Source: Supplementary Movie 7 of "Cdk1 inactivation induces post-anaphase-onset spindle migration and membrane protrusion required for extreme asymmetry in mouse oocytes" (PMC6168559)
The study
The authors film live mouse oocytes, isolated from the ovary and matured in culture, during the first meiotic division. They follow the spindle, the chromosomes and the oocyte outline at 5-min intervals, and use inhibitors to test the role of the cell-cycle kinase Cdk1.

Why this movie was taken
It is the untreated control (Figure 2a) for oocytes given the solvent DMSO or the Cdk1 inhibitor flavopiridol from 6 h after germinal vesicle breakdown (GVBD, the entry into meiosis I). One oocyte is shown in a single panel. Red: chromosomes (H2B-RFP). Green: spindle microtubules (SiR-Tubulin, a far-red dye shown in green). Red and green overlap looks yellow. Fluorescence is a maximum projection of a confocal stack (about 50 µm deep, 3.5 µm steps) merged with brightfield, which shows the whole oocyte. The printed clock is hours:minutes after GVBD, from 07:00 to 08:15 in 16 frames, about 5 min apart. No scale bar is visible in the two frames checked.

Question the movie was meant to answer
In an oocyte without any drug, what do the chromosomes, the spindle and the oocyte outline do over this period, and at what times after GVBD?

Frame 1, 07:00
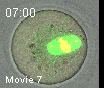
This mouse oocyte is in meiosis I, the division that separates homologous chromosomes and discards one set into a small polar body. Its homologues are paired as bivalents, held together by crossovers and arm cohesin. The spindle, which in mouse oocytes is built without centrioles, must bi-orient them, and actin normally carries it toward the cortex so that division is highly unequal. From other work, high Cdk1-cyclin B activity maintains metaphase; once the checkpoint is satisfied, the APC/C triggers destruction of cyclin B and securin, freeing separase to cut cohesin. This untreated control times chromosome separation, spindle change and reshaping of the oocyte against that expected fall in Cdk1 activity, which the movie does not report directly.

At 07:00 the oocyte is still before anaphase. SiR-Tubulin shows a compact, bipolar, barrel-shaped spindle, already off-centre with one pole close to the cortex, so migration is well advanced. Most H2B-RFP-labelled chromatin forms one mass across the spindle equator, but two small pieces sit apart, one toward each pole. They could be two bivalents not yet congressed or the two homologues of one separated pair; a single time point cannot decide, and the projection hides their depth and pairing. The oocyte outline is smooth and nearly circular, with no polar body, so the cortex has not begun to bulge or contract visibly.

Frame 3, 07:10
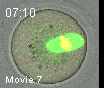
The spindle is lengthening while most homologues still sit together at its equator, so the oocyte is either in late metaphase or on the verge of anaphase. SiR-Tubulin shows it growing by about a tenth, with the inner pole tapering. The outer pole does most of the moving, halving its gap to the cortex, while the main chromatin mass barely shifts, so this is mostly stretching rather than transport of the whole spindle. A change in tilt could add to the apparent lengthening.

The two small H2B-RFP pieces have moved outward in opposite directions, almost to the pole tips. Bivalents still congressing should approach the equator, so these are more likely the two homologues of one small pair, separated early or never joined and pulled poleward by kinetochore microtubules. Unrelated chromosomes at opposite poles remain possible.

The unsplit main mass argues against general cohesin cleavage yet, and the cortex shows no clear bulge or furrow.

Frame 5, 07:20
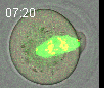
The oocyte has entered anaphase I: its homologues have come apart, and a cortical dome now stands over the outer pole. The main chromatin mass is still single at 07:15, though already about a quarter broader along the spindle than at 07:10, and forms two ragged sets by 07:20. Arm cohesin was therefore probably being cut over these ten minutes, consistent with APC/C and separase acting. A small H2B-RFP piece trails between the sets, perhaps a late-separating chromosome. The two early pieces remain at opposite poles.

SiR-Tubulin shows the spindle about 15% longer, suggesting that midzone sliding helps push the sets apart.

At 07:15 the outer pole almost touches the cortex, which has a slight shoulder there. By 07:20 the flanking cortex, the granules and the spindle have all drawn inward by up to a tenth of the oocyte's diameter, but the cortex over the pole stays where it was, leaving a granule-free dome with the pole at its base. The dome thus forms mainly because the rest of the oocyte withdraws. Actomyosin contraction around a weaker cap could do this, perhaps permitted by falling Cdk1 activity; a brief push by the pole within the 5 min is not excluded. A closed furrow is not evident.

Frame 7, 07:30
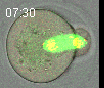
The oocyte is moving one homologue set into its forming polar body, in mid-to-late anaphase I. The two H2B-RFP sets nearly double their separation while the spindle keeps about the same length, and each set's gap to its pole falls by almost half. Chromosome-to-pole movement (anaphase A) therefore dominates here; midzone sliding adds little unless microtubule loss at the poles balances it. The small trailing piece has rejoined the inner set; another piece now lags behind the outer set.

The whole spindle then advances outward, mostly after 07:25, and its outer pole enters the dome, with the outer set straddling the neck. The dome tip, almost still until 07:25, moves outward in the same five minutes, so spindle entry and dome growth go together. In other mouse oocytes, spindle migration after anaphase onset is reported to induce the protrusion [PMC7341875]. Here the dome was already present while the pole lay at its base, so a cortical change may start it and the spindle enlarge it. The oocyte flanks and neck draw inward, suggesting cortical contraction that may also drive cytoplasm and spindle outward, though actomyosin is unlabelled. The neck is still wide and the spindle is not pinched.

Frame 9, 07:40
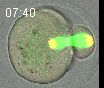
The oocyte has shifted from anaphase into cytokinesis, with one homologue set on each side of a closing furrow. The spindle keeps nearly the same length while the H2B-RFP sets move about two-fifths farther apart and compact at its ends, so anaphase A is finishing. The piece lagging behind the outer set has almost rejoined it.

Until 07:35 the spindle poles stay nearly still while the neck moves inward and the polar body enlarges; this places the outer set beyond the neck. By 07:40 the whole spindle has advanced, bringing the outer set against the polar-body cortex and the spindle middle to the neck. Granules and the oocyte's far side shift the same way by about half as much, so part of this is the oocyte moving as a whole. SiR-Tubulin then shows an hourglass, narrowed by roughly a third at the neck, mostly after 07:35. Ingression at mid-spindle suggests that midzone signals such as centralspindlin and RhoA guide an actomyosin ring, though neither is labelled. The sharp band there coincides with the brightfield membrane shadow, so it does not demonstrate a midbody. Microtubules still cross the open neck.

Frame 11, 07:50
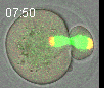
The oocyte is in cytokinesis, squeezing the middle of its spindle, while chromosome movement has nearly stopped. The SiR-Tubulin waist narrows by about a quarter, at a similar pace in both 5-min steps, but the spindle halves on either side keep their width. This local pinch fits a closing actomyosin ring that gathers midzone microtubules into a bundle. The furrow now meets the spindle edge, yet microtubules still pass through, so abscission is not shown.

The two H2B-RFP sets move only about 5% farther apart and compact into narrow plates; the last ragged piece of the outer set has been gathered in. Chromatin at the inner pole now extends past the strong tubulin signal, suggesting that anaphase A is complete and polar microtubules are being lost.

The polar body no longer grows, so ingression now acts mainly on the neck. A small bleb-like protrusion on the oocyte beside it, clear from 07:45, may reflect cortical pressure, though its origin is uncertain.

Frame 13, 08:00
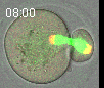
The oocyte is in late cytokinesis, with its two homologue sets separated, but closure has slowed and the polar body is now pivoting at the neck. The SiR-Tubulin waist narrows little or not at all, though overlap in the projection could hide further narrowing. Densely packed midzone microtubules may resist the ring. A lasting bundle is normal: in other mouse oocytes, abscission seems to follow formation of the metaphase II spindle [PMC10654508].

The polar body shifts sideways along the oocyte surface, and its spindle half swings with it by roughly 15–20°, steadily over both 5-min steps. The inner half tilts less, leaving a bend at the neck: the midzone bundle behaves like a hinge. Uneven cortical tension or confinement by the zona could turn the polar body.

The H2B-RFP sets stay compact and stop separating, so anaphase movement is over. Both spindle halves slim slightly, consistent with microtubule loss or bundling. The oocyte flank beside the neck hardly changes and the small bleb persists, so this interval shows no clear easing of cortical contraction.

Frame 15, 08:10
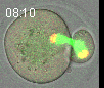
The oocyte stays in late cytokinesis: the furrow holds around the midzone bundle, while the spindle half in the polar body swings further about it. That half turns by roughly another 15°, faster after 08:05, and the oocyte half tilts only about 5°, so the bend at the neck sharpens. The polar-body outline barely moves, so sideways displacement cannot explain this swing; either the spindle half rotates inside, or the polar body rolls in place. Uneven cortical flow or twisting of the neck could do either, but actomyosin is unlabelled.

The outer H2B-RFP set draws away from the nearest cortex as its spindle half shortens by about a tenth. This fits loss of spindle microtubules, but the set also presents a broader face than at 08:00, so the half may be tipping in depth. Both sets stay condensed, with no nuclei visible. SiR-Tubulin still crosses a neck of nearly unchanged width, so abscission is not shown. The small bleb persists.

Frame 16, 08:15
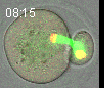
The oocyte ends the movie in late cytokinesis, still joined to its polar body by midzone microtubules, while its spindle halves appear to go on losing or bundling microtubules. In the oocyte, the SiR-Tubulin half slims by roughly a tenth beside a nearly stationary homologue set. In the polar body, the half looks about a tenth shorter and its edge facing away from the oocyte becomes frayed and dim.

The swing about the neck slows to about 5°, and the polar body now slides a little along the oocyte in the same direction, so displacement may contribute this time. The outer H2B-RFP set rounds from a bilobed plate into a broader clump with a larger visible area. A plate turning toward face-on explains this better than clustering alone, and tipping of the half in depth would also make it look shorter.

The waist does not clearly narrow, so abscission remains unshown. No metaphase II spindle has formed either. This control therefore separates homologues around 07:15–07:20, domes its cortex by then, and furrows mainly from 07:35 to 07:50.

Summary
The mouse oocyte halves its chromosome set by separating homologues on an off-centre spindle and discarding one set in a small polar body. From 07:00 to 07:10, SiR-Tubulin shows the spindle lengthening while most homologues stay together at its equator. The main mass broadens by 07:15 and H2B-RFP resolves into two sets by 07:20, as expected when APC/C activity frees separase to cut arm cohesin. By then the spindle is about a quarter longer than at 07:00, close to the 24% reported in other control oocytes [PMC7341875]. Over the same five minutes the flanking cortex and the contents draw inward, leaving a dome over the outer pole. Until 07:40 the sets move apart mainly by approaching the poles, while the spindle advances and carries the outer set into the polar body. The furrow pinches the spindle middle mostly from 07:35 to 07:50, probably by actomyosin contraction. Its waist then holds around a bundle of midzone microtubules. The polar-body half of the spindle swings about this bundle and looks shorter, and both chromosome sets stay condensed. At 08:15 microtubules still cross the neck.

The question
The movie answers this clearly for the order and approximate times of the main events in one oocyte. Homologues share the equator at 07:00, apart from two small pieces, and have separated by 07:20. The outline is nearly circular at 07:00, shows a slight shoulder at 07:15 and a dome at 07:20. At 07:40 one set lies on each side of the furrow and the spindle is an hourglass; by 08:00 it is tightly waisted and bent, and by 08:15 more sharply bent. The answer is partial for the end of division, because neither abscission nor a metaphase II spindle appears; in other mouse oocytes abscission seems to come after that spindle forms [PMC10654508]. One control cannot show variation or Cdk1's role.

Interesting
First, two small H2B-RFP pieces sit near opposite poles before general separation. They could be homologues of one pair that lost or lacked a crossover. Opposite poles would give a balanced outcome here if sisters stay joined, but such early separation precedes most segregation errors in oocytes of aged mice [PMC4507009]. The positions are clear; the pairing is a guess. Kinetochore labelling with three-dimensional tracking, then chromosome-specific FISH on both products, would test it.

Second, the dome appears because the rest of the oocyte withdraws while the cortex over the pole stays in place, with the spindle pole only at its base. The dome tip moves outward later, as the spindle enters. Cortical contraction may start polar body extrusion and spindle migration, reported to induce protrusion [PMC7341875], may enlarge it. I am fairly confident of the order, less of the cause, because the pole nearly touched the cortex at 07:15. Imaging actin and myosin II at shorter intervals, with local myosin inhibition or spindle displacement, would test it.

Third, the polar-body half-spindle swings by about 30–40° after 07:50 while the waist hardly narrows. A similar bend develops in the study's DMSO control, so it is not peculiar to this oocyte. The midzone bundle may act as a hinge under uneven cortical tension. The swing is clear, the mechanism uncertain. Tracking cortical beads would separate polar-body rolling from internal rotation; removing the zona would test confinement.

